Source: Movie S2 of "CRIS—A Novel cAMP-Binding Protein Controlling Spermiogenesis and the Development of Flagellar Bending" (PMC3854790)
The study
The authors study CRIS, a protein with a predicted cyclic nucleotide-binding domain. They made mice lacking the gene (Cris-deficient) and compared their sperm with wild-type sperm.

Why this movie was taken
It is part of the comparison of swimming in the two genotypes. Sperm from the cauda epididymis swim freely in a shallow chamber (150 µm deep) under non-capacitating conditions, that is, without the BSA and bicarbonate used to induce capacitation, the maturation step before fertilization. No fluorescent marker is described for this movie; the methods describe dark-field imaging with 1 ms light pulses, so cells look bright on black. 10× objective, 37 °C, 60 frames per second, shown in real time. The stage could be moved by hand to follow cells. The caption names both genotypes; the frames supplied show one field each, so they probably appear one after the other, but the order is not certain. Many stored frames are repeats. No scale bar or clock is visible in the frames supplied.

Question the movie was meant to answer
How do wild-type and Cris-deficient sperm swim under non-capacitating conditions?

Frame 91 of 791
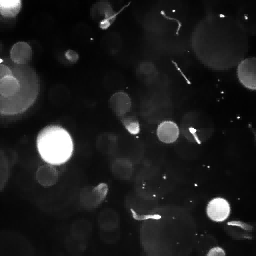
Mouse sperm taken from the cauda epididymis, where they acquire and store the ability to swim, are suspended here in free fluid. Each cell has a hook-shaped head carrying the DNA, a midpiece packed with mitochondria, and a long flagellum. In a normal flagellum, ATP-driven dyneins slide the microtubule doublets of the axoneme past one another. Linkages between the doublets turn sliding into bending, and switching dynein activity from side to side sends waves toward the tip and pushes the cell forward. In mouse sperm, cAMP made by the bicarbonate-sensitive soluble adenylyl cyclase speeds this beat through protein kinase A. Without added bicarbonate or BSA, that stimulation should be low, so the test is of basal swimming, and whether it needs CRIS, a possible cyclic nucleotide sensor.

The few sperm near focus hold different shapes: one flagellum forms an S-like curve, another is nearly straight, and a third turns sharply near one end. A short, bright cell could be folded, or simply tilted in the deep chamber. The broad discs are probably out-of-focus cells or debris at other depths. A curved tail could be caught mid-beat or be stuck, so one frame shows neither motility nor genotype.

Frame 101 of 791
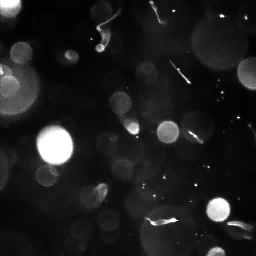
At least three sperm are swimming, so their axonemes make working beats even without added bicarbonate or BSA. Debris stays fixed around them, which rules out stage movement or bulk flow. The lower sperm advances head-first by about half its visible length while its flagellum passes from a hooked tail to an arch, then an S, and back to a similar hook. Bends of opposite sign forming in turn suggest that dynein activity switches between sides of the axoneme, probably about one beat cycle here. Near the top, one sperm swims head-first toward the edge of the field, its tail bending to either side. Another, out of focus, slides head-first from beneath a sharper cell it had overlapped, advancing about two-thirds of a visible length.

Other cells gain little ground. The short, bright sperm changes shape in place, favouring tilting or rolling over a fixed fold. The straight sperm flexes only slightly at its thin end; the bead on its flagellum may be a retained cytoplasmic droplet. Forward swimming would fit wild type, but this mixture does not establish genotype.

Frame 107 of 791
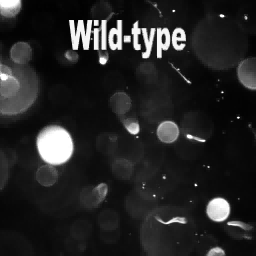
The label identifies these cells as wild type, so sperm carrying CRIS sustain forward swimming without added bicarbonate or BSA. The lower sperm moves head-first by roughly another quarter of its visible length. Its flagellum goes from a trough to an arch of opposite curvature, then to a shallow S, so dynein sliding still appears to bend the axoneme to both sides in alternation. The upper sperm's head also advances, going from blurred to compact and bright, probably because it rolls or beats out of the focal plane. Its neighbour's tail, bending in turn, moves toward the edge of the field.

Wild-type cells are not uniformly progressive. The short, bright sperm reorients with little net movement; it could be held at one end or swimming obliquely. The straight sperm flexes only near its thin end, and the curved cell at the lower edge is still. Lack of progress in a single cell therefore cannot be taken as a sign of CRIS loss.

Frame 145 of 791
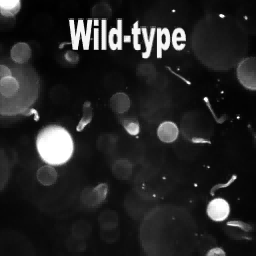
Wild-type sperm sustain propulsion over many flagellar shapes without the capacitation stimuli, each advancing head-first by about two visible lengths. The lower sperm keeps reversing its bends, consistent with continued switching of dynein activity, but its path turns past the bright disc. A slightly asymmetric beat, an incomplete roll or an unseen contact could steer it. The upper sperm holds a straighter course while its head alternates between compact and drawn-out, and its tail swings in and out of focus. A refocus midway blurs the debris too, but the head already alternates before it. That suggests rolling or a three-dimensional beat; in mouse sperm, rolling averages out bend asymmetry and keeps paths straight (PMC4354980). Two more cells, one from each side, also swim inward, so progression is common here.

The straight sperm's head stays put while its tail swings aside, probably a beating cell stuck at its head. Its tail leaves the bead behind, so the bead is debris, not a cytoplasmic droplet. The short, bright sperm still reorients with little progress.

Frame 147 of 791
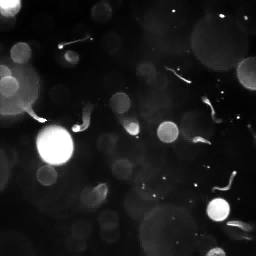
Wild-type sperm beat independently of one another: over two frames, only part of a beat cycle if none is skipped, each flagellum changes shape in its own way, as expected if dynein switching is timed within each axoneme. In the sperm that entered from the right, a sharp hook near the tail tip gives way to a gentle S with curvature closer to the head, probably a new bend starting as the old one leaves the tip. The lower sperm's S deepens into a near right-angle bend as its head edges forward.

The sperm held at its head develops a shallow wave along its flagellum while its head barely moves, supporting attachment rather than a failed motor. The short, bright cell arches in place, so it too is bending actively. At the left, one sperm extends toward the brightest disc, and beside it the sperm that had come down from the top turns its head that way and sharpens as the tail blurs, suggesting out-of-plane beating. The curved cell at the lower edge stays still.

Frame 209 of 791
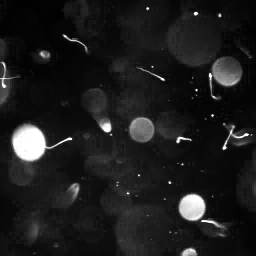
Wild-type sperm keep up basal propulsion and use the chamber's full depth. Measured against the debris, because the whole field shifts as the stage is moved, the lower sperm advances about three visible lengths, reversing its bends on the way. Another slips behind or in front of the brightest disc and comes out head-first on the far side, so the disc lies at another depth and is no barrier. Its former neighbour blurs into an oval and then a faint disc as it swims out of the focal plane, which shows that such discs can be sperm.

The sperm that had entered from the right crosses the head-anchored cell and swims on, covering more than four visible lengths. The anchored head makes no headway while its tail keeps bending, which strengthens the case for firm adhesion with working dynein. The short, bright cell goes from straight to sharply hooked in place, so its motor bends the axoneme without net progress, probably because it is held or swimming obliquely.

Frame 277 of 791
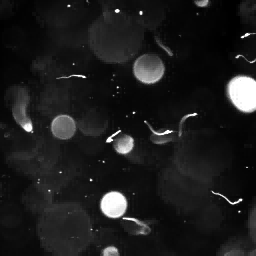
Wild-type sperm keep sustained propulsion, and the stage now seems to follow one of them. Relative to debris, the sperm that crossed a curved cell advances head-first by more than three visible lengths, alternating S-shapes and bends as its path curves. Another swims past the debris discs and leaves the field.

A small disc beneath the followed sperm moves the opposite way by about two visible lengths, sharpening and brightening with a faint trail behind it, so it is probably a sperm head swimming toward focus. Its bright edge shifts, perhaps from rolling.

Not every cell progresses: the one that emerged beside the brightest disc curls into a U and reorients with little gain. Two curved sperm hold their shape, suggesting dead cells or arrested axonemes, whereas the head-anchored sperm still waves its tail. The short, bright cell drifts about half its visible length while bending, so it is not firmly held; oblique beating now seems likelier.

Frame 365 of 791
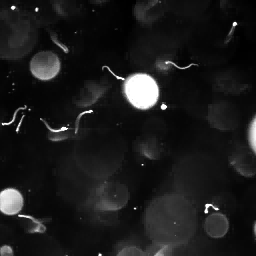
Wild-type sperm keep basal propulsion but steer quite differently. Two neighbours swim head-first side by side past the brightest disc, then part. One crosses the next disc in an arc and, reversing its bends, reaches the short, bright cell. The other almost doubles back, tail hooked, until its head meets the brightest disc's edge. A temporarily asymmetric beat or a failure to roll would cause such a turn. Calcium increases bend asymmetry in mouse sperm, but nothing here reports it, and a surface could also have deflected the cell.

A newcomer advances about one visible length with a gently waving tail, while the formerly followed swimmer leaves the field. Debris blurs together with the cells at one point, so that blurring reflects refocusing, not rolling.

The short, bright cell drifts again while bending, supporting weak or oblique swimming. Another foreshortened cell bends from compact to zigzag with little progress. The two curved sperm stay rigid, strengthening the case for dead or arrested axonemes.

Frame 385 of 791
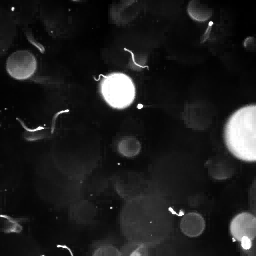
Wild-type sperm keep progressing on basal axonemal bending, and the cell that doubled back swims on past the brightest disc. With stage drift subtracted, it advances about half its visible length, its head vanishes into the disc's glare, and its exposed tail goes from a smooth curve to several tight bends. It therefore probably passes at another depth, which weakens my suggestion that the disc might have deflected it.

The newcomer advances about two-thirds of its length and turns away from the disc while reversing its bends. Another sperm enters head-first at the lower edge. The foreshortened cell flips through zigzag, S and hooked shapes and gains nearly its projected length, so it does propel itself, probably obliquely.

Several faint discs hold position among the debris while their brightness rises and falls as neighbouring discs stay steady. These are probably out-of-focus sperm, tethered yet still beating or rolling. The two curved cells remain rigid.

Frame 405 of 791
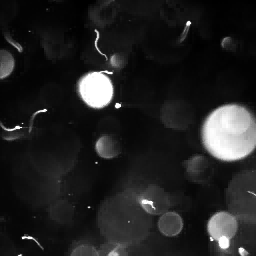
Wild-type sperm go on turning alternating flagellar bends into forward progress. With stage drift subtracted, the sperm hidden by the brightest disc emerges head-first on its far side while waves continue along its tail, confirming that it passes at another depth rather than being blocked. The newcomer advances just over half its visible length, its hind tail swinging repeatedly from side to side as its path keeps turning away from the disc. The sperm entering at the lower edge gains a similar distance and twice regains an arched shape, consistent with cyclic dynein switching in the axoneme. The foreshortened cell hooks, folds and re-extends but gains only about half its projected length, probably because it swims obliquely.

A faint disc travels among the debris and slides across that cell, so it is probably another sperm swimming out of focus. Other discs brighten and dim in place, as expected of tethered, beating cells. The two curved sperm remain rigid.

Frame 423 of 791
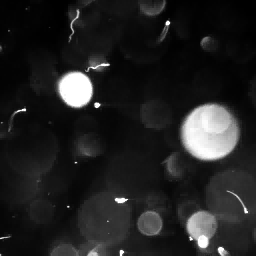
Wild-type sperm sustain the same basal propulsion. The cell that emerged beside the brightest disc now clears it completely. With stage drift subtracted, it advances about two-thirds of its visible length, crossing a small out-of-focus disc without slowing or turning. Its head and midpiece stay fairly straight while small, tight bends change along the rest of its flagellum, probably waves travelling toward the tip. The newcomer advances a similar distance as its flagellum reverses curvature. The sperm at the lower edge passes through a hooked tail and a shallow U as it swims out of view. The foreshortened cell folds from a zigzag into a compact shape but progresses little, still fitting oblique beating.

One disc below the largest holds its place while its bright edge shifts from side to base and back, strengthening the case for a tethered, beating sperm. By contrast, the curved cell at the left, and another exposed by stage movement, keep their arches, consistent with arrested axonemes, though the second is seen only briefly.

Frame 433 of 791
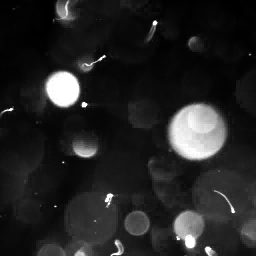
Wild-type sperm keep swimming on basal axonemal bending. With stage drift subtracted, the cell that cleared the brightest disc advances about half its visible length. Its front part stays fairly straight while the small bends behind merge into a tight hook near the tail tip, consistent with bends growing as they travel backward along the thinner, more flexible flagellum. The newcomer's head leaves the field while its tail swings from a wavy line to a sideways hook. At the lower edge, a sperm arches, straightens and folds into an S, so that cell is beating vigorously.

The foreshortened cell refolds with almost no progress. Below the largest disc, the hazy body fades and spreads into a long arc while its outer tip keeps its place among the debris, supporting a tethered sperm sweeping through depth. Crescents that appear and vanish nearby are probably other out-of-focus cells beating or passing. The two curved cells remain rigid, strengthening the case for arrested axonemes.

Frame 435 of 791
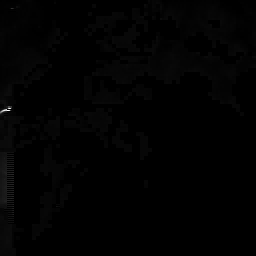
The sperm reveal nothing new about their beating here, because almost the whole field goes dark within two frames. Swimmers, tethered cells and debris all vanish together, so this is a cut or wipe in the film, probably between genotypes, and not a loss of motility. The rigid, arched sperm at the left edge remains as a fragment in nearly the same place, most likely a remnant of the previous image, so it adds no evidence that its axoneme is arrested.

If the wild-type section ends here, it sets the baseline: without added bicarbonate or BSA, many sperm with CRIS reverse their bends and swim head-first, some beat while tethered or oblique, and a few stay rigid. A few non-progressing Cris-deficient cells would therefore mean little. The useful test is whether, across the population, flagella still bend to both sides, send waves toward the tip and convert them into progress.

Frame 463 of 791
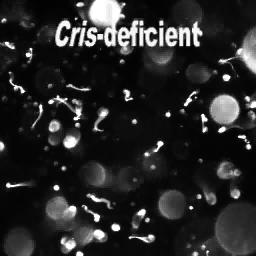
The field now holds Cris-deficient sperm, which confirms that the dark frames were a change of genotype. Mice lacking CRIS still make sperm with flagella that reach the cauda epididymis, since slender tails trail from several bright heads. CRIS is therefore not absolutely needed to build a tail, though this says nothing about the internal order of the axoneme or its motor control.

Tail shapes vary: some are nearly straight or gently arched, others wavy, and one near the large bright disc folds sharply into a V, with a thin limb running back from the bend. Such a fold could be a fixed hairpin from faulty assembly or cytoplasm removal, a passing bend, or two overlapping cells. Compact bright bodies among them could be tilted sperm, shed cytoplasm, isolated heads or immature germ cells.

Because this is a new field, no cell can be tracked yet. The test is whether these shapes reverse and drive progress, as in wild type.

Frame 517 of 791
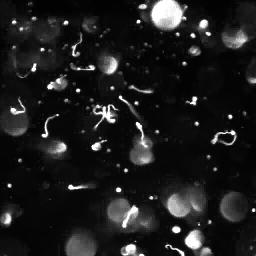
Sperm lacking CRIS can still beat and propel themselves, so the protein is not essential for dynein-driven bending. With stage drift subtracted, one of two neighbours near the lower edge advances head-first by over one and a half visible lengths, passing through a C, an arch and a wavy line, at roughly half the pace of the early wild-type swimmers. The other gains only about one, apparently head-first, while its tail goes from zigzag to tight hook to fold.

What stands out is how strongly some flagella curl. Beside two rigid sperm, flagella coil and uncoil in place. Elsewhere two sperm swim into each other and tangle, and their overlapping tails, not one flagellum, outline a nearly closed loop. Deep bends with little progress suggest bending that exceeds or is more one-sided than the wild-type beat, perhaps from altered calcium or cAMP control, but entanglement clearly explains part of it.

At least four sperm keep their straight or arched shapes throughout, so arrested axonemes occur here too. The V-shaped cell also keeps its limbs at the same angle until it leaves the field, after about 20 frames. That argues against a passing bend and favours a fixed fold or two joined cells.

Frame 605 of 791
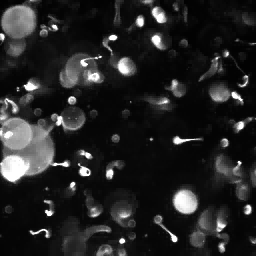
Cris-deficient sperm differ sharply from cell to cell: some bend deeply in place while others swim off. With stage drift subtracted, the S-shaped cell beside the hazy oval curls into a loop, opens to an arch and folds again, staying within about one visible length. Another near the top closes into a ring and straightens again with similarly little gain. Their axonemes can thus both form and release deep bends, arguing against permanent hairpins. An exaggerated, one-sided beat would explain such local swimming, but oblique beating, which some wild-type cells probably also showed, could look alike.

The knot beside the two rigid sperm breaks up, so entanglement accounted for part of its coiling. One member works free and travels nearly two visible lengths, its leading part hooking deeply to one side and then the other. A second stays beside the tip of a rigid cell, folding and opening, so it is probably held there. The two sperm that had outlined a loop also separate, and one swims steadily, thick end first, for about two and a half visible lengths, slower than the best wild-type swimmers. Useful propulsion therefore survives without CRIS in some cells. The straight sperm elsewhere keeps its shape, and late blurring of rigid cells and debris together reflects a focus change. The defect, if real, seems to be uneven beat control rather than motor loss.

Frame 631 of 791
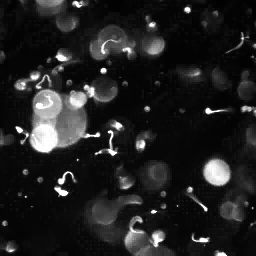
In some Cris-deficient sperm, the axoneme now seems to favour bends to one side over balanced alternation. The clearest case lies over the pale disc. Its tail is straight at first, then curls deeply and keeps the same sense of curvature along most of its length for about 20 frames, roughly two wild-type beat cycles, with only a small counter-bend near the tip at the end. Meanwhile its head turns but hardly leaves its place against the disc. Dynein activity biased to one side of the axoneme would cause this, and turning without progress is the expected mechanical result. Adhesion of the head remains possible.

Bending is not always locked. The looped cell near the rigid sperm opens into an extended S before recurving, and two lower neighbours refold repeatedly; with stage drift subtracted, each gains only about half its visible length. Several straight or arched sperm stay rigid. Loss of CRIS therefore probably disturbs beat shape and switching, though these frames cannot say whether calcium, cAMP or axonemal structure is the cause.

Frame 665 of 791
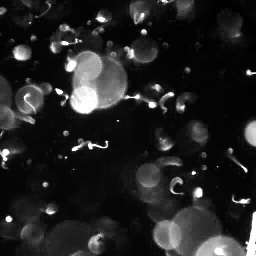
Cris-deficient sperm keep their axonemes bending strongly yet gain little ground. With stage drift subtracted, the sperm looped beside the rigid cells opens until nearly straight, passes through a gentle S and curves again into a C, travelling only about one visible length. Its dynein-driven bends can therefore be released and perhaps reversed, so any bias to one side is not a permanent lock. The two lower neighbours cross and end almost end to end, shifting together by roughly half to two-thirds of a length. Another, over a disc near the top, folds from arch to V and gains about half a length.

The sperm curled over the pale disc holds the same one-sided bend for several more frames, longer than a wild-type flagellum keeps one bend here, while its head swings round to the disc's edge. It then shortens into a compact bright body, probably by tilting out of plane, so whether the bend ever reversed cannot be read. The shift of its head argues against firm adhesion.

Several straight or arched sperm remain rigid, and a newly exposed hooked cell also holds its shape, probably with an arrested axoneme.

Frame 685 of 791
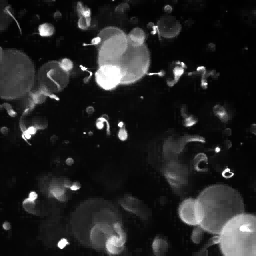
Cris-deficient sperm still drive strong bends that yield almost no travel. One compact cell near the large discs opens into a hook, then curls into a nearly closed ring, shifting only a fraction of its length relative to debris. Dynein bending one side of the axoneme without a timely reversal would do this, though the ring could be partly a helix seen end-on. A sperm entering at the lower edge goes from nearly straight with a hooked end to an S and then a compact fold, also almost in place. The two lower neighbours separate and refold repeatedly, one blurring through depth, with little gain.

The cell that had become compact at the pale disc's edge extends a thin, straight tail while keeping its place. This supports tilting and shows its bend can be released, but makes adhesion plausible again.

Several hooked, S-shaped and arched sperm stay rigid, as before. Poor progress therefore combines apparently arrested axonemes with active but ineffective beating; the molecular link to CRIS is not visible here.

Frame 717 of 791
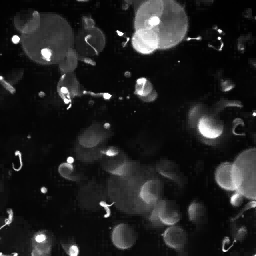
Cris-deficient flagella form and release deep bends, but still turn few of them into travel. With stage drift subtracted, the two neighbours between the large discs hook, straighten and cross repeatedly, then overlap almost where they began. The sperm near the lower edge likewise uncoils and refolds with hardly any gain. This points to working dynein whose bends are poorly balanced or poorly propagated, though tethering or oblique beating could contribute.

The ring-shaped sperm soon opens until nearly straight before bending again, so its ring was a passing deep curl, and my suggestion that its bend lacked a timely reversal is weakened. A newly exposed sperm likewise changes from a rod to a J.

One sperm uncurls from the cluster of rigid cells and moves head-first by roughly two-thirds of its visible length, so some propulsion survives without CRIS. Several hooked and arched cells remain rigid, still suggesting arrested axonemes.

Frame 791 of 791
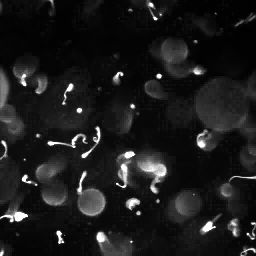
Cris-deficient sperm range from near-normal swimming to no movement. With stage drift subtracted, one sperm, probably the one that had uncurled from the cluster and then blurred through focus, passes a cell folding in place. It drives head-first for nearly two visible lengths in about 30 frames, its tail alternating between straight, hooked and zigzag shapes. That matches the pace of the faster wild-type swimmers, so CRIS is not essential for an axoneme to switch bends and make thrust. A second advances steadily by about one and a third lengths at a little over half that pace. A third crosses a stationary cell and moves off head-first, its front straight and its tail sharply hooked.

Others still waste their bending: beside a disc, one goes from C to arch to rod almost in place. The stationary cell keeps a small loop partway along its length throughout, and other cells keep hooked, coiled or arched shapes, suggesting arrested axonemes, or flagella fixed in a bend during sperm formation.

Overall, loss of CRIS seems to make beat control unreliable from cell to cell rather than remove the motor. Reduced cAMP sensing is a plausible cause, but the movie reports neither cAMP nor calcium, and two sampled fields cannot measure the difference.

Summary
Sperm swim when dyneins slide axonemal doublets and switch sides, so that bends of alternating sense travel tailward and push the cell head-first. In wild type (labelled by frame 107, ending near 435), this works without added bicarbonate or BSA. Several sperm reverse their bends and progress: about two visible lengths between frames 107 and 145, and three or more by 277. Paths curve, one cell nearly doubles back (365), one beats while held at its head, another bends with little gain, and a few stay rigid.

Cris-deficient sperm are seen from 463. They have flagella, and many bend deeply, but those bends often yield little travel: cells loop, open and refold almost in place (517–717). Others keep straight, hooked or arched shapes. Some still swim: one advances over one and a half lengths by 517, another about two and a half between 517 and 589, and a third nearly two in about 30 frames (739–771), as fast as the better wild-type cells. The motor therefore survives without CRIS; probably its control or mechanical setting is disturbed.

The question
Partly answered. Wild-type sperm commonly swim head-first with alternating bends (frames 101–147, 209–277, 405–433). Cris-deficient sperm vary more: many are rigid or curl strongly without progressing (605–717), while a few swim effectively (517, 589, 771, 791), most of them more slowly than the early wild-type swimmers. CRIS is thus not essential for dynein-driven bending or thrust, but seems needed for reliable, productive swimming. A beat biased to one side is possible: one cell kept a deep curl of one sense for nearly 30 frames (611–639), about three wild-type beat cycles. Other mutant cells release their bends or bend to both sides (535–577, 665–717), so the bias is not general. Single fields, repeated frames, out-of-plane swimming, tethering, entanglement and the crowded mutant field prevent measuring speed, beat symmetry or motile fraction across the population. The movie cannot show whether cAMP sensing is responsible.

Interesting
Mutant sperm differ sharply from one another despite sharing a genotype. CRIS loss may push each cell past or short of a threshold during tail assembly. The variation is clear, its cause speculative. Tracking single beats, then fixing the same cells for electron microscopy, would test this.

Some mutant flagella hold hooks, one V-shaped cell keeps its fold until it leaves the field (463–485), and one keeps a small loop partway along (717–791). Faulty assembly or incomplete cytoplasm removal could fix these bends, although dead cells or overlap could look similar. Confidence is moderate. Viability dye, membrane stain and comparison of testis, caput and cauda sperm would separate these.

Compact bright bodies are more numerous in the mutant field than in wild type, roughly 19 against 4 per frame, and the paper's separate recording of capacitated sperm leans the same way. They could be shed germ cells or cytoplasm, pointing to defective sperm formation, but many may be tilted or defocused sperm or debris, and the mutant field is denser overall. Confidence is low to moderate. DNA and acrosome staining, blinded counts and testis histology would test it.

